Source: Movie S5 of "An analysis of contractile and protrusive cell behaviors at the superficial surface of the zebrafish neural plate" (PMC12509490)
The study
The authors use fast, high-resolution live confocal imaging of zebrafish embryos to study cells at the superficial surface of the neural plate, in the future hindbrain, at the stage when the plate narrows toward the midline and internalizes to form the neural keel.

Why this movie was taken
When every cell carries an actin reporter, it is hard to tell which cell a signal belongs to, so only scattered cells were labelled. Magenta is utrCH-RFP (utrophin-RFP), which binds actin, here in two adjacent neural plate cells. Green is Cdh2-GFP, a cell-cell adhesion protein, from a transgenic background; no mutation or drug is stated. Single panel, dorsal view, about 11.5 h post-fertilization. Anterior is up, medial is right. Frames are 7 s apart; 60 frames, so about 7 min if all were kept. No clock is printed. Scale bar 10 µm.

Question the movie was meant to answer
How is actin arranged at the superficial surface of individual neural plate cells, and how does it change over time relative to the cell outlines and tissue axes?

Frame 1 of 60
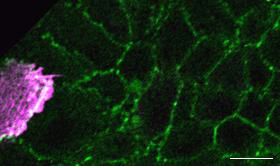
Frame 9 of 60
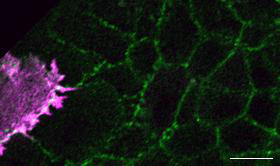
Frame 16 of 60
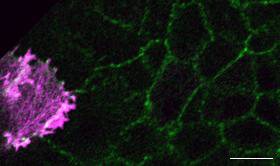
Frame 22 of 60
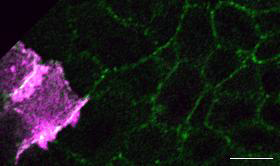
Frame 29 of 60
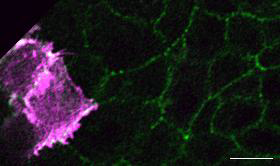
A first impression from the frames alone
A small unlabelled cell seems to lose its exposed surface within about 2 min, leaving a nearly single Cdh2 border. Seen: Cdh2 outlines a small cell roughly 7-9 µm across early on (frames 1-9). It is about 7 µm by frame 12 and a narrow triangle of about 5 µm in frames 14-17. By frames 21-22 it cannot be told from a straight, continuous border. Inference: this may be rapid surface constriction and internalization of one cell, or its covering by neighbours. It would be fast, and it lies outside the most medial cells, where earlier work places most constriction. It could also explain how the kinked border ahead of the labelled cell became straight. The notes follow only the labelled cells and miss it. Alternatives are one border fading below detection or the optical section leaving that cell's surface.

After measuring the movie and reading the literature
One neural plate cell loses its surface patch
One cell in the fish neural plate shrinks its outlined upper face from about 70 to under 10 square micrometres in roughly four to six and a half minutes and then can no longer be seen between its neighbours, which matches the already described way these cells sink inwards.

What cannot be tested comes first: there are no depth slices, and the cell carries no actin or myosin label, so neither its descent nor the force behind it is shown. What is seen is one cell, in one movie, losing its outlined surface.

The cell's Cdh2 ring draws in from about 69 µm2 in frame 1 to 47 in frame 12, 28 in frame 22, 13 in frame 30 and 6 in frame 37; other seeds and smoothings change this by only a few µm2. The ring is real: its contrast beats the same tracer's 90th percentile at random points in 16 of 16 tested frames, and after frame 36 no dark interior is left.

The first note is wrong on timing. At frames 21-22, 40% of the area remains. Closure takes about 36 frames: 4.2 min at the stated 7 s, or 6.5 min if the Fig 3A time labels, matched to frames by eye, are right. It is also only half right on place: by Fig 3A's midline the cell moves from about 31 to about 20 µm away, the edge of the authors' midline zone.

Some measurements are less tidy. The posterior side is the weakest throughout, though it does not fade steadily. The three neighbours stay visible but vary, one between about 76 and 126 µm2, so they exclude a whole-field loss of focus but not a change of section through one tapering cell. Covering by unlabelled neighbours also stays open, as the authors leave it.

The best account is ordinary internalization. The source paper says cells internalize singly, counts para-midline events (Fig 1H), plots similar falls in area (Fig 4C) and shows that a 70 µm2 start is typical there (Fig 2F). The group's 2019 paper describes medial cells shrinking until they leave the plane; forebrain work finds similar shrinkage. In Movie S2, one of six hand-picked cells also closed, from about 40 µm2, its interior gone by about frames 31-36; five did not vanish. In Movie S1 two encircled cells lose their dots. Movie S9 was only viewed.

The straight border is explained without anything new: its medial part is the shrinking cell's own edge. What remains is one timed example of a reported behaviour, not mentioned for this movie.

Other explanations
1) Covering or capping by unlabelled neighbours, about 10% as the sole cause: untestable here because no neighbour carries the actin label; the authors leave purse-string and capping closure open. The labelled cells never reach this cell.
2) Optical section leaving a tapering cell on this curved tissue, about 7%: not excluded without z. Against: 3 of 3 neighbours stay visible in the same plane; area traces at three levels 0.5 µm apart nearly coincide in the paper's shrinking examples (Fig 4C). For: overall green falls 36.8 to 20 and neighbours drift by tens of percent.
3) One border fading, about 2%: the weak posterior side does not fade steadily while the area falls eightfold or more, and its contrast is higher at frames 34-36 (1.5) than at 7-10 (0.7).
4) Temporary contraction, about 1%: no re-opening seen to frame 60.

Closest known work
PMC12509490 (source, opened): nearest. Same tissue, stage and reporter, individual cells shrinking and internalizing, para-midline included; does not point out this cell. PMC6372647 (passages opened): hindbrain medial cells shrink the dorsal surface cell by cell and leave the imaging plane; most lateral cells do not over 60 min. PMC7846805 (passages opened): forebrain plate cells on both sides of the 20 µm line shrink with 45 s oscillations. What is left as new: nothing in kind, only one timed example.

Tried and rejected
Tracer making outlines from noise: rejected by the random-point null. Border fading: per-side contrast shows a weak but not steadily fading posterior side. Closure at 21-22: outline still there. Pulsed shrinkage: no clear period in residuals, SD 2.9 µm2 with one bad outline at frame 27; weak test. Covering by the labelled cells: they stay lateral.
Movie S2: 5 of 6 hand-picked cells did not vanish; of these one (d) shrank 87 to 45 µm2 and tracker c drifted to other outlines. The sixth (e) fell from 40 to 16-18 µm2 by about frames 37-43; in a fixed view its dark interior is gone by about frames 31-36, and later tracker values are drift. The six were hand-picked, so no rate can be drawn. The small compartment below the border was not resolved. Movies S1 and S9 judged by eye only.

